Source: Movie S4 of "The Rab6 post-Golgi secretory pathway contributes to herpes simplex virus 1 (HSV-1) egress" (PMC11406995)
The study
The authors use fluorescence microscopy of fixed and live cultured cells to ask which cellular routes newly made HSV-1 particles take out of infected cells. They label viral proteins and cellular Rab proteins, Rab6a being an established marker of the Golgi and of vesicles leaving it.

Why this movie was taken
It compares neighbouring Vero cells (African green monkey kidney) in a dish given both a non-replicating adenovirus vector expressing mCherry-Rab6a (red) and HSV-1 IH01, which expresses the viral envelope glycoprotein gM tagged with pHluorin (green). The field includes cells with detectable red only, green only, or both. pHluorin is pH-sensitive: dim in acidic compartments, bright at extracellular pH. Live TIRF microscopy, which excites fluorophores at or near the attached plasma membrane, began at 6 hours post-infection. Single two-colour panel, 478 frames; no clock or scale bar is visible in the frames supplied, and the frame interval is not stated.

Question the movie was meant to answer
Where are the red and green signals in each cell, how do they change over time, and do their distributions differ between cells with one or both labels?

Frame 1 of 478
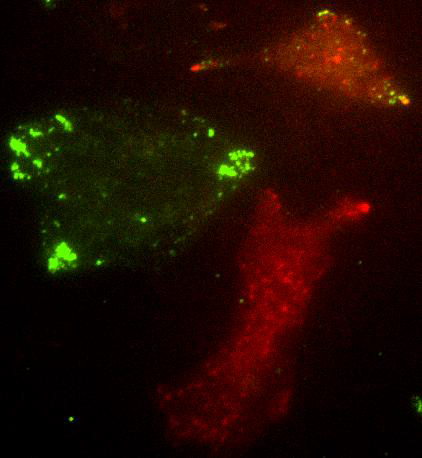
Newly made HSV-1 particles acquire their envelope from Golgi- or endosome-derived membranes and, in other work, ride inside transport vesicles to the plasma membrane, where fusion releases them. Rab6a normally directs Golgi-derived carriers along microtubules to the cell surface, so the experiment asks whether virus uses that route. gM-pHluorin should brighten when an acidic carrier opens to neutral medium, while mCherry-Rab6a marks carriers close enough to the attached membrane for TIRF to excite them.

At this start, about 6 hours after infection, one infected cell without detectable mCherry-Rab6a already carries dense gM clusters at three corners, with only sparse puncta between them. Exocytosis has probably been directed to these margins, leaving virions or gM on the surface, though one frame cannot exclude gM in non-acidic vesicles. This cell still has its own, unlabelled Rab6a. The elongated neighbour shows Rab6a puncta over a diffuse pool and concentrated at a protrusion tip, but little gM, so it is either uninfected or not yet making enough to detect. The doubly labelled cell has smaller gM spots along its edge and at its tips. Rab6a marks two of those tips, strongly at the end of the long process, where gM is faint, and also at the opposite tip, where gM is bright. This suggests a shared destination but does not prove shared vesicles; strong gM also bleeds into the Rab6a display, so mixed colour alone overstates overlap.

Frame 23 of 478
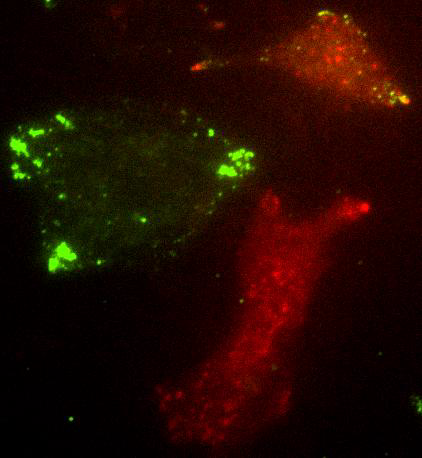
Rab6a carriers keep moving through the cortex while most of the gM deposits stay put. In the elongated cell, Rab6a puncta change position and brightness from one sampled moment to the next, but the cell outline and the Rab6a-rich protrusion tip persist. Rab6a carriers are probably moving along microtubules and entering or leaving the TIRF layer. A punctum that disappears could have fused, moved deeper or lost its Rab6a. The diffuse pool probably combines cytosolic Rab6a with carriers too faint or crowded to resolve.

The doubly labelled cell gains a gM spot at its edge, close to the gM at its upper corner. The spot appears within one frame at 19, reaches full brightness by 20 and is still in place at 23. Sudden appearance followed by immobility is how single HSV-1 particles look when an acidic vesicle opens beneath Vero cells (PMC10883806), so this is a probable exocytosis, at a margin that already holds gM. No separate Rab6a spot sits there beforehand. In the gM-only cell the corner clusters keep nearly the same shape and brightness, which favours gM held in place, probably in released particles stuck to the cell or beneath it, over gM diffusing freely in the membrane.

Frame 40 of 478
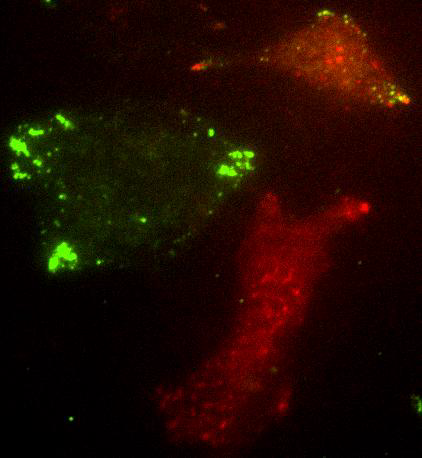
The doubly labelled cell moves a bright gM punctum toward its overlapping tip. The punctum shows at frame 26 on the body side of the tip's gM spots, advances steadily to about frame 33, pauses until 38 and then moves on toward the tip. Its directed run with a stop fits transport on microtubules, in a carrier neutral enough not to quench pHluorin, although a particle carried along the outer surface could look similar. No Rab6a spot travels with it, so at least this visible gM does not move on a membrane rich in the tagged protein. The central Rab6a patches stay largely separate from the gM at the margins.

The elongated cell redistributes its Rab6a membranes within the same mid-body zone. Scattered puncta give way to a looser arrangement with short, curved segments, and one spot on the zone's flank becomes prominent late in the interval. In other cells Rab6a carriers are often tubular as well as round, so these may be tubules leaving or passing near the Golgi; closely spaced vesicles could look the same. The protrusion tip stays strongly labelled, which fits carriers being held or continually replaced there. No lasting gM appears in the mid-body or tip, so active Rab6a traffic alone does not produce detectable gM. The gM-only cell's corner clusters persist, supporting stable surface accumulation.

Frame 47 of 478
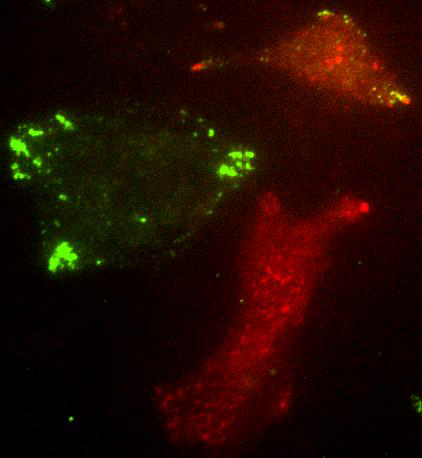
The doubly labelled cell delivers its moving gM punctum into the overlapping tip. The punctum leaves its pause, reaches the gM already at the tip by about frame 45 and is joined to it by 47, so scattered spots become a streak. Some gM at this tip therefore arrives by transport or by movement along the surface, already bright, rather than by unquenching in place. Rab6a does not accompany it as a distinct spot.

The elongated cell keeps exchanging Rab6a membranes within its mid-body on the scale of a few frames, with no net transport toward either end. The flank spot fades, while a spot a little nearer the broad end brightens and stays bright. Higher in the zone, separate puncta give way to a short, bent chain, which could be a tubule or several vesicles lying close together. The steady protrusion tip suggests a longer-lived Rab6a pool than the mid-body carriers. One faint gM punctum becomes distinct near this cell's broad end, beside a blurred gM patch. It is probably a stray particle or out-of-focus virus, and alone it does not show that the cell is infected. The gM-only cell's corner clusters do not visibly change, in keeping with anchored deposits.

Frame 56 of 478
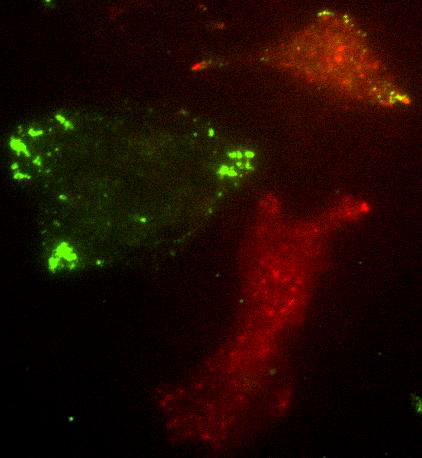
The elongated cell breaks up its larger Rab6a structures and rebuilds others within the same mid-body zone. The bright flank spot first lengthens, then resolves into two or three neighbouring puncta, and by the end these form a dimmer, short streak. Over the same frames the bent chain shrinks to a compact spot among scattered puncta. A tubule dividing into carriers could produce this, but so could clustered vesicles drifting apart, or parts of a membrane leaving the TIRF layer. The dimming is gradual, with no sudden spreading flash, so it gives no evidence of exocytosis; Rab6a, being on the cytosolic face, would report fusion poorly anyway. A small punctum also becomes visible at the base of the bright-tipped protrusion and stays there, perhaps a paused carrier.

The gM-only cell's corner clusters hold their arrangement. In the doubly labelled cell, gM spots shift slightly at the overlapping tip, without a clear new deposit or visible delivery by Rab6a carriers.

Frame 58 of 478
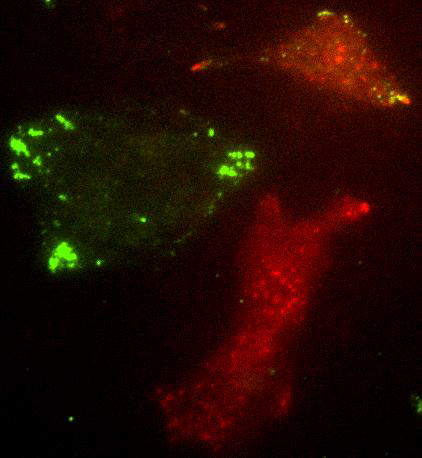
The elongated cell keeps rearranging its Rab6a membranes within one frame to the next, again without moving the overall pool. On the mid-body flank, the short streak becomes a beaded row of several puncta along the cell's edge, and a second, diagonal row appears just above it. Carriers queued along shared microtubules, or tubules constricting into vesicles, could both look like this; so could separate carriers that happen to line up. The punctum at the protrusion base is still present, slightly nearer the protrusion, which supports a carrier that is paused or held there rather than passing through.

In the doubly labelled cell, a gM spot appears in the body near the long process. It is nearly invisible at frame 57 and clear at 58, so its onset takes about one frame, but with only one clear frame it cannot yet be called a fusion event. The gM-only cell's corner clusters remain unchanged.

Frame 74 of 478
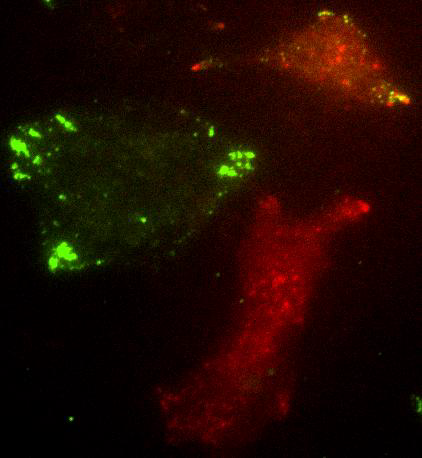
The doubly labelled cell keeps the gM spot that appeared near its long process. The spot holds its position through the whole interval, brightest near frame 65 and dimmer by 74. Abrupt onset followed by persistence in one place fits a particle released beneath the cell and trapped there, so this is a probable exocytosis away from the main gM tips. No distinct Rab6a spot marked the site beforehand. A non-acidic gM vesicle docking in the TIRF layer could look similar.

The elongated cell gathers its mid-body Rab6a membranes into fewer, larger structures. The beaded rows break up within a few frames. A short streak then forms on the flank and brightens into a compact cluster before shrinking to a spot, while puncta higher in the zone draw together into one broad patch. Carriers may be clustering or fusing near the Golgi, but crowding of separate vesicles or Golgi membrane entering the TIRF layer could look the same. The punctum at the protrusion base stays almost fixed and only varies in brightness, so it is probably a tethered carrier changing depth. In the gM-only cell, the main corner clusters persist, but some smaller deposits change shape slightly, so not all gM is rigidly anchored.

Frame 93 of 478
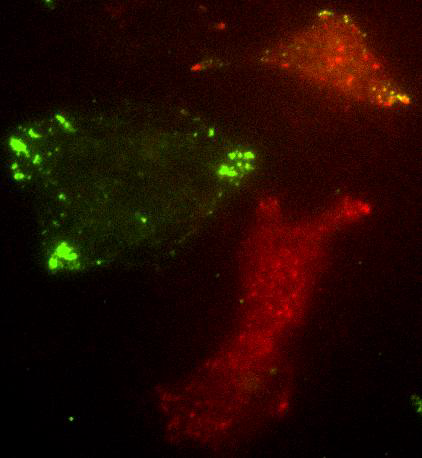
The elongated cell disperses the mid-body Rab6a clusters it had just gathered. The broad patch high in the zone and the compact spots below it give way to many smaller puncta spread along the mid-body, so the clustering was reversible. This favours crowded carriers that separate again over lasting fusion, although Golgi membrane leaving the TIRF layer would look similar. The punctum at the protrusion base brightens in place, then fades by the end without visibly travelling, which fits a tethered carrier changing depth or a site visited repeatedly. Near the broad end, a small marginal projection gains a brighter Rab6a spot late in the interval, perhaps a carrier reaching the cell edge.

The doubly labelled cell keeps several central Rab6a spots in roughly the same places, so these membranes are more persistent than the elongated cell's mid-body puncta. Its gM spots shift slightly at the overlapping tip without a clear new deposit. The gM-only cell's main clusters hold, and the smaller deposits change only modestly.

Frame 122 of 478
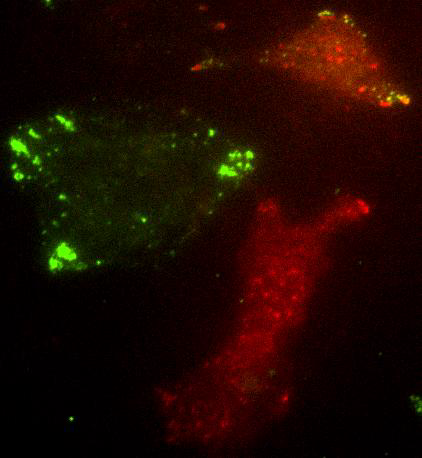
The doubly labelled cell now shows gM on a Rab6a membrane. Just behind the overlapping tip, a Rab6a spot appears by about frame 96, dims from 103 to 108, and is distinct again from about 112. A faint gM signal lies at the same place and dims and returns with it, whereas Rab6a spots in the elongated cell carry essentially none. The two proteins therefore probably share one compartment here. Its weak gM would fit an acidic lumen that quenches most of the pHluorin, or simply few copies of gM. Because the membrane hardly moves, this is co-residence rather than observed co-transport.

The elongated cell spaces its mid-body Rab6a membranes into separate puncta. Two spots on the lower flank bridge into a short row at frame 107 and are separate again by 112, so gathering and dispersal remain reversible, which favours individual carriers over one stable, fused compartment. At the protrusion tip, the Rab6a pool tightens into a short bar at the extreme edge in the last frame or two, so even this long-lived pool probably turns over internally. The gM-only cell's clusters stay anchored. Small faint gM puncta come and go between them, some lasting only a frame or two; these could be mobile vesicles or small releases of gM that diffuse away, and they leave no deposit.

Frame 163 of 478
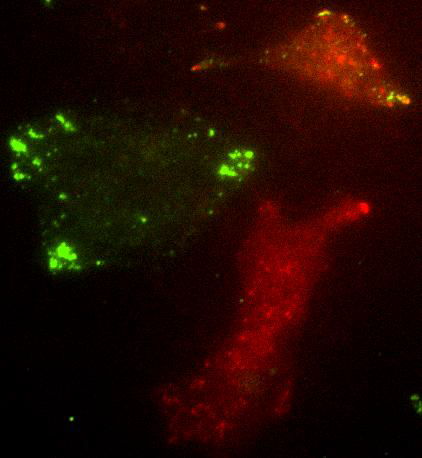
The doubly labelled cell gives the clearest link so far between Rab6a and gM appearing at the surface. On its edge behind the overlapping tip, a Rab6a spot has sat in one place since at least frame 124. A gM spot appears there at frame 139, brightens again at 143 and stays, while Rab6a falls to less than half by 148. Virus leaving a docked Rab6a vesicle would do this: with the related pseudorabies virus, Rab6a gathers before fusion and disperses after it (PMC4256261). This is one event, and Rab6a returns to the site by about frame 161, so chance overlap remains possible.

The other Rab6a membrane, just behind the tip, vanishes with its faint gM between frames 144 and 149. It leaves no gM deposit, so it probably moved or left the TIRF layer rather than fused. A second lasting gM spot appears nearby at frame 159 without a distinct Rab6a spot beneath it, so the visible gM gains are not all alike. The Rab6a patch beside the tip dims and partly recovers.

The elongated cell keeps its bar of Rab6a at the protrusion tip for most of the interval; it ends as a rounder spot. The marginal spot near the broad end fades. The gM-only cell's main clusters hold, with small deposits around them subtly reshaping, so most gM remains anchored.

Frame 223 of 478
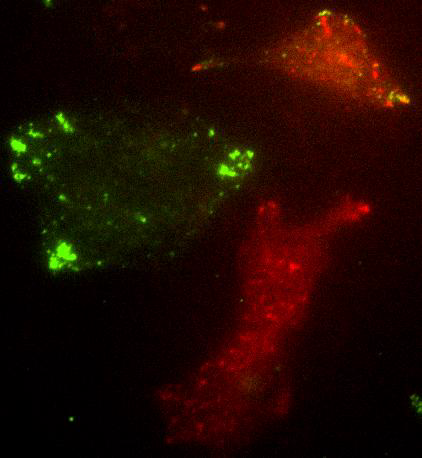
The doubly labelled cell redistributes Rab6a membranes toward its margins and adds gM at its upper corner. A gM spot appears at frames 181 to 183 just inside the gM already there and is still present at 223, so this margin is probably an active exit site. The Rab6a comes later: edge spots are more distinct by about frame 203, and by 223 an elongated Rab6a structure runs inward beside the new gM, while the edge spot nearer the overlapping tip has become a short column. The streak could be a tubule or closely spaced carriers. Because the gM spot precedes it, the streak cannot have delivered that gM, although both use the same corner.

The elongated cell develops a Rab6a spot high in its mid-body from about frame 183, largest at the end, while nearby puncta increasingly look like short segments, probably tubules or aligned carriers. Puncta also appear behind the protrusion tip around frames 193 to 203, and the shorter protrusion ends with two distinct spots, so carriers probably supply both.

The gM-only cell's main clusters hold. Beside the corner cluster on its far side, a new gM patch appears at frame 195, is bright by 200 and fades to a blur by 223. Released gM spreading away, or a vesicle leaving the TIRF layer, would both explain this.

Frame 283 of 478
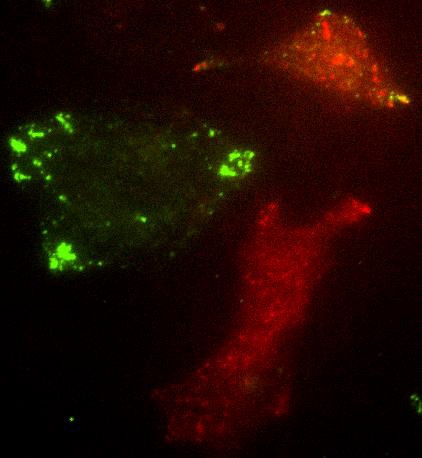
Both infected cells now gain lasting gM spots beneath them. In the doubly labelled cell, one appears beside the inner flank of the upper-corner Rab6a rod at frame 229, is bright by 231 and stays fixed. In the gM-only cell, a faint fixed punctum in mid-body more than doubles in a single frame at 281 and stays bright. A docked acidic carrier that opens and leaves its particle in place would do this, though a second particle arriving could look the same. The patch beside this cell's far corner cluster also rebuilds from about frame 255 to 283 into a compact, brighter deposit, as if gM were added repeatedly at one site. The main clusters hold.

The doubly labelled cell keeps its Rab6a rod behind the upper corner, so my picture of carriers heading for the edge now looks less likely than a held or repeatedly refilled membrane. The new gM lies beside the rod rather than on it, which makes the rod a possible source without showing it. The edge column merges into a longer streak, then separates again.

The elongated cell disperses its larger mid-body Rab6a structures into finer puncta and short segments. The prominent spot fades after frame 233, and from about 263 the zone looks finer-grained. Clustered carriers probably separated or left the TIRF layer. The protrusion tip stays labelled, while the shorter protrusion's two spots give way to several small puncta.

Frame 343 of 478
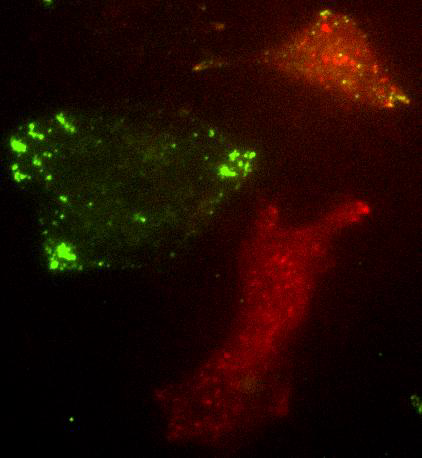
The doubly labelled cell gains several lasting gM spots beneath its body in quick succession. One appears at frame 290 and reaches full brightness over about four frames, another at 301 close to the central Rab6a patch, and a third at 307 near the upper-corner rod; two fainter spots, one of them at the central patch, strengthen around 294 to 303. All stay almost fixed to the end. Sudden onset without a later spread fits acidic carriers opening and leaving particles trapped under the cell, although without a capsid label virions cannot be told from capsid-free light particles. Release therefore extends well beyond the tips. No distinct Rab6a spot lies at the first or third site beforehand, and at the second the central patch is merely close, so these events do not show a Rab6a carrier, though a weakly labelled one could be missed over the diffuse pool.

The gM-only cell does the same on a smaller scale: faint fixed puncta brighten abruptly at frames 307 and 313 and stay bright. Its main clusters hold.

The Rab6a rod behind the upper corner holds until about frame 333, then becomes compact. The elongated cell's fine segments give way to distinct round puncta, so bleaching alone does not explain the earlier fine-grained look; it gains no lasting gM in its mid-body or tip.

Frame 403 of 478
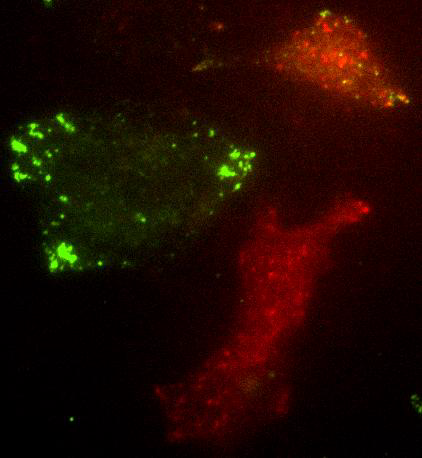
The gM-only cell adds a gM deposit just outside one of its corner clusters. Only faint puncta lie there at frame 343. A spot shows by about frame 363, dims, then brightens through frames 383 to 393 as a short streak, and is compact at the end. This growth fits particles released repeatedly beside an established exit site, but the deposit changes shape and shifts as it grows, so mobile gM gathering there is equally possible. Some gM in this cell plainly moves: along the margin beside another corner, a small punctum appears at about frame 400 and runs into a fixed deposit within a few frames. The cell has no detectable mCherry-Rab6a, so release here does not need the tagged protein; its own Rab6a could still act.

In the doubly labelled cell, the body gM spots all persist, including the one at the central Rab6a patch, which strengthens the case for trapped particles. A further gM spot brightens abruptly at frame 388 on the edge where the Rab6a column had been, and stays.

The elongated cell forms a straight Rab6a segment near its protrusion base around frames 383 to 393, probably a tubule or aligned carriers, which has largely faded by the end. Puncta appear along the protrusion, consistent with carriers resupplying its tip, but no gM follows.

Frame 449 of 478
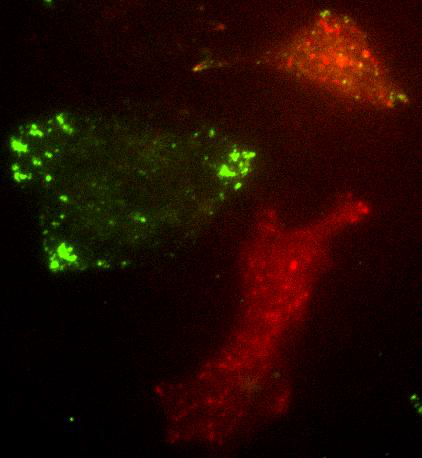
The doubly labelled cell brings Rab6a and gM up together at the end of its long process. From about frame 424 to 438 gM there rises two- to threefold from its level at the start of the interval and Rab6a about doubles, at a tip where both had been faint. Shared delivery would explain this, but so would the tip settling closer to the glass, which would brighten both labels. At the overlapping tip the two part company: Rab6a drops by about 40 percent while most of the gM remains. Rab6a thus turns over at a site where gM stays, so co-localization at a tip can be transient and says little about delivery by itself.

The elongated cell remodels individual Rab6a membranes that last longer than the carriers around them. One mid-body spot is distinct by frame 426, stretches into a slanted streak at 441, and is compact and bright again at 449, in nearly the same place. A tubule extending and then retracting would do this, as would several carriers crowding and spreading. Lower down, another spot brightens through 434 to 441, then loses definition. My early contrast between short-lived mid-body carriers and a long-lived protrusion tip was therefore too sharp. No gM follows.

The gM-only cell's main clusters hold; marginal deposits beside one corner become slightly more extended, too modest a change to establish new release.

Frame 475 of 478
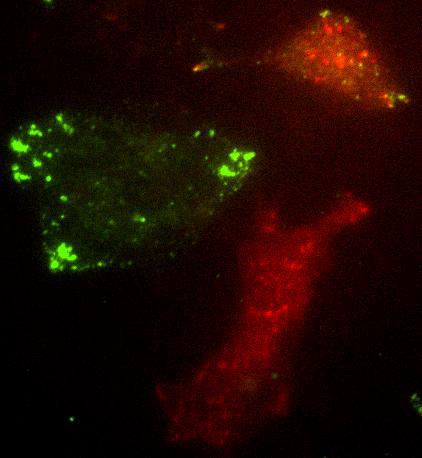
The elongated cell builds a longer Rab6a structure across its mid-body within a few sampled frames. A spot stands out by frame 458, gains a tail by 462 and becomes a curved, beaded line by 471 that remains at 475. A tubule extending from a Golgi-derived membrane would explain this growth, though carriers gathering along a shared track could too. Nearer the protrusion, the bright spot from frame 449 shrinks, a second appears beyond it by 462, and both end as short streaks. Membrane may be passing toward the protrusion, but the two coexist at 466, so this was not simply one carrier moving. No gM follows.

In the gM-only cell, the deposit that had grown outside the corner nearest this neighbour now stretches along the margin and disperses by 471. That makes a fixed heap of released particles less likely there and favours mobile gM or loosely held particles. On the adjacent margin, a small deposit already in place gains a second lobe at frame 461, roughly doubles in brightness by 463 and stays so, which fits a new particle released beside it or a vesicle docking. Peripheral gM is therefore less firmly anchored than the main clusters.

The doubly labelled cell again shows Rab6a spots beside gM at its overlapping tip, supporting turnover there.

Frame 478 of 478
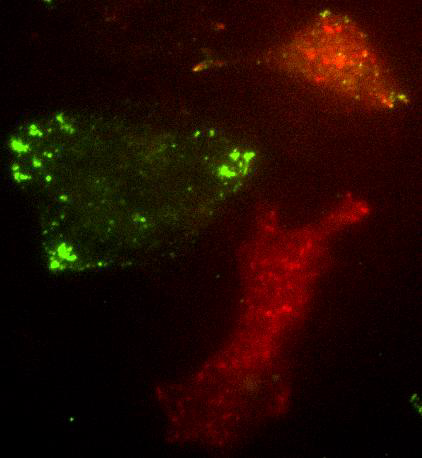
The elongated cell breaks up its curved mid-body Rab6a structure almost as soon as it has formed. The arm on one side fades by frame 476, and by frame 478 the remainder is a small spot and a brighter, compact streak with a gap between them. A tubule that retracts or divides would do this, but such quick separation fits lined-up carriers equally well, so the growth at frame 475 is weaker support for a tubule than I suggested. Toward the protrusion, two adjoining spots draw into one slanted streak, while the tip stays labelled.

The gM-only cell's main clusters do not visibly change, and no new gM deposit appears in any cell over these consecutive frames. Across the movie, Rab6a membranes remodel within a few frames while most gM stays put. In the doubly labelled cell one Rab6a membrane carried faint gM, and one edge site gained gM as its Rab6a fell, but most new gM spots had no distinct Rab6a beneath them. gM also accumulates in a cell without detectable mCherry-Rab6a, whose own Rab6a remains untested.

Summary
HSV-1 particles acquire their final envelope on Golgi- or endosome-derived membranes and, in other work, leave in vesicles that fuse with the plasma membrane. Rab6a normally sends Golgi carriers to that membrane. From frame 1, about 6 hours after infection, the gM-only cell already holds dense gM at three corners. These clusters persist to frame 478, probably as released particles held on or beneath the cell. Lasting gM is added around and between them, including abrupt steps at frames 281, 307 and 313, while one marginal deposit that grows over frames 343 to 403 later disperses.

The elongated Rab6a-only cell repeatedly gathers and disperses mid-body membranes, often within a few frames, and keeps a Rab6a-rich protrusion tip. It gains no gM in either place, only a faint punctum and blur near its broad end.

The doubly labelled cell starts with gM mainly at its edge and tips. It gains about ten lasting gM spots, each appearing within one to four frames (19, 58, 139, 159, 181, 229, 290, 301, 307, 388); these are probable releases of virions or light particles, which cannot be separated without a capsid label. One gM punctum instead moves visibly into a tip (frames 26 to 47). Elapsed times are unknown because the frame interval is not stated.

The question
In the gM-only cell, gM sits in large, stable corner clusters with smaller, more changeable puncta around them (frames 1, 122, 478). In the Rab6a-only cell, Rab6a fills the mid-body as remodelling puncta and segments and concentrates at a tip (frames 1, 56, 478). In the doubly labelled cell, gM forms smaller spots at edges and tips and increasingly beneath the body (frame 343), while Rab6a is diffuse with central patches, an upper-corner rod and labelled tips. The signals share tips, but strong gM bleeds into the Rab6a display, so mixed colour overstates overlap. Two observations link them more directly: a Rab6a membrane carries faint gM from about frame 96 to 146, and an edge site gains gM at frames 139 to 143 as its Rab6a falls. Most other new gM spots have no distinct Rab6a spot beneath them beforehand. Distributions therefore differ, but with one main cell per class the cause could be infection stage, expression level or cell shape, and cells without mCherry-Rab6a still have their own Rab6a.

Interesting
First, gM builds up at cell corners (frames 1 to 478). HSV-1 particles collect at such sites in Vero cells, together with a microtubule plus-end motor that reaches the tips even without infection (PMC10883806), and in HeLa cells Rab6-dependent secretion is focused beside focal adhesions (PMC6605799). I am confident of the clustering but unsure whether tracks, adhesions or both set the sites. Imaging gM with paxillin and ELKS, then displacing ELKS or growing cells on adhesive micropatterns, would test it.

Second, Rab6a concentrates at a protrusion tip in a cell with almost no gM. In another movie of this study, an MRC5 cell without active HSV-1 infection also holds bright Rab6a at the end of a process. Tips are therefore likely host delivery sites that virus later uses, though plasma-membrane geometry could contribute. Tracking a Rab6a cargo with pHluorin before and after infection would test it.

Third, only one of about ten gM gains in the doubly labelled cell coincides with a distinct Rab6a spot that then falls. With pseudorabies virus, Rab6a gathers at the site before fusion and disperses afterwards (PMC4256261). Either most HSV-1 carriers here hold too little tagged Rab6a to stand out over the diffuse pool, or other routes also operate. My confidence is low with one cell. Averaging many fusion events, with Rab5a and mCherry-only controls, a capsid label and Rab6a depletion, would separate these.

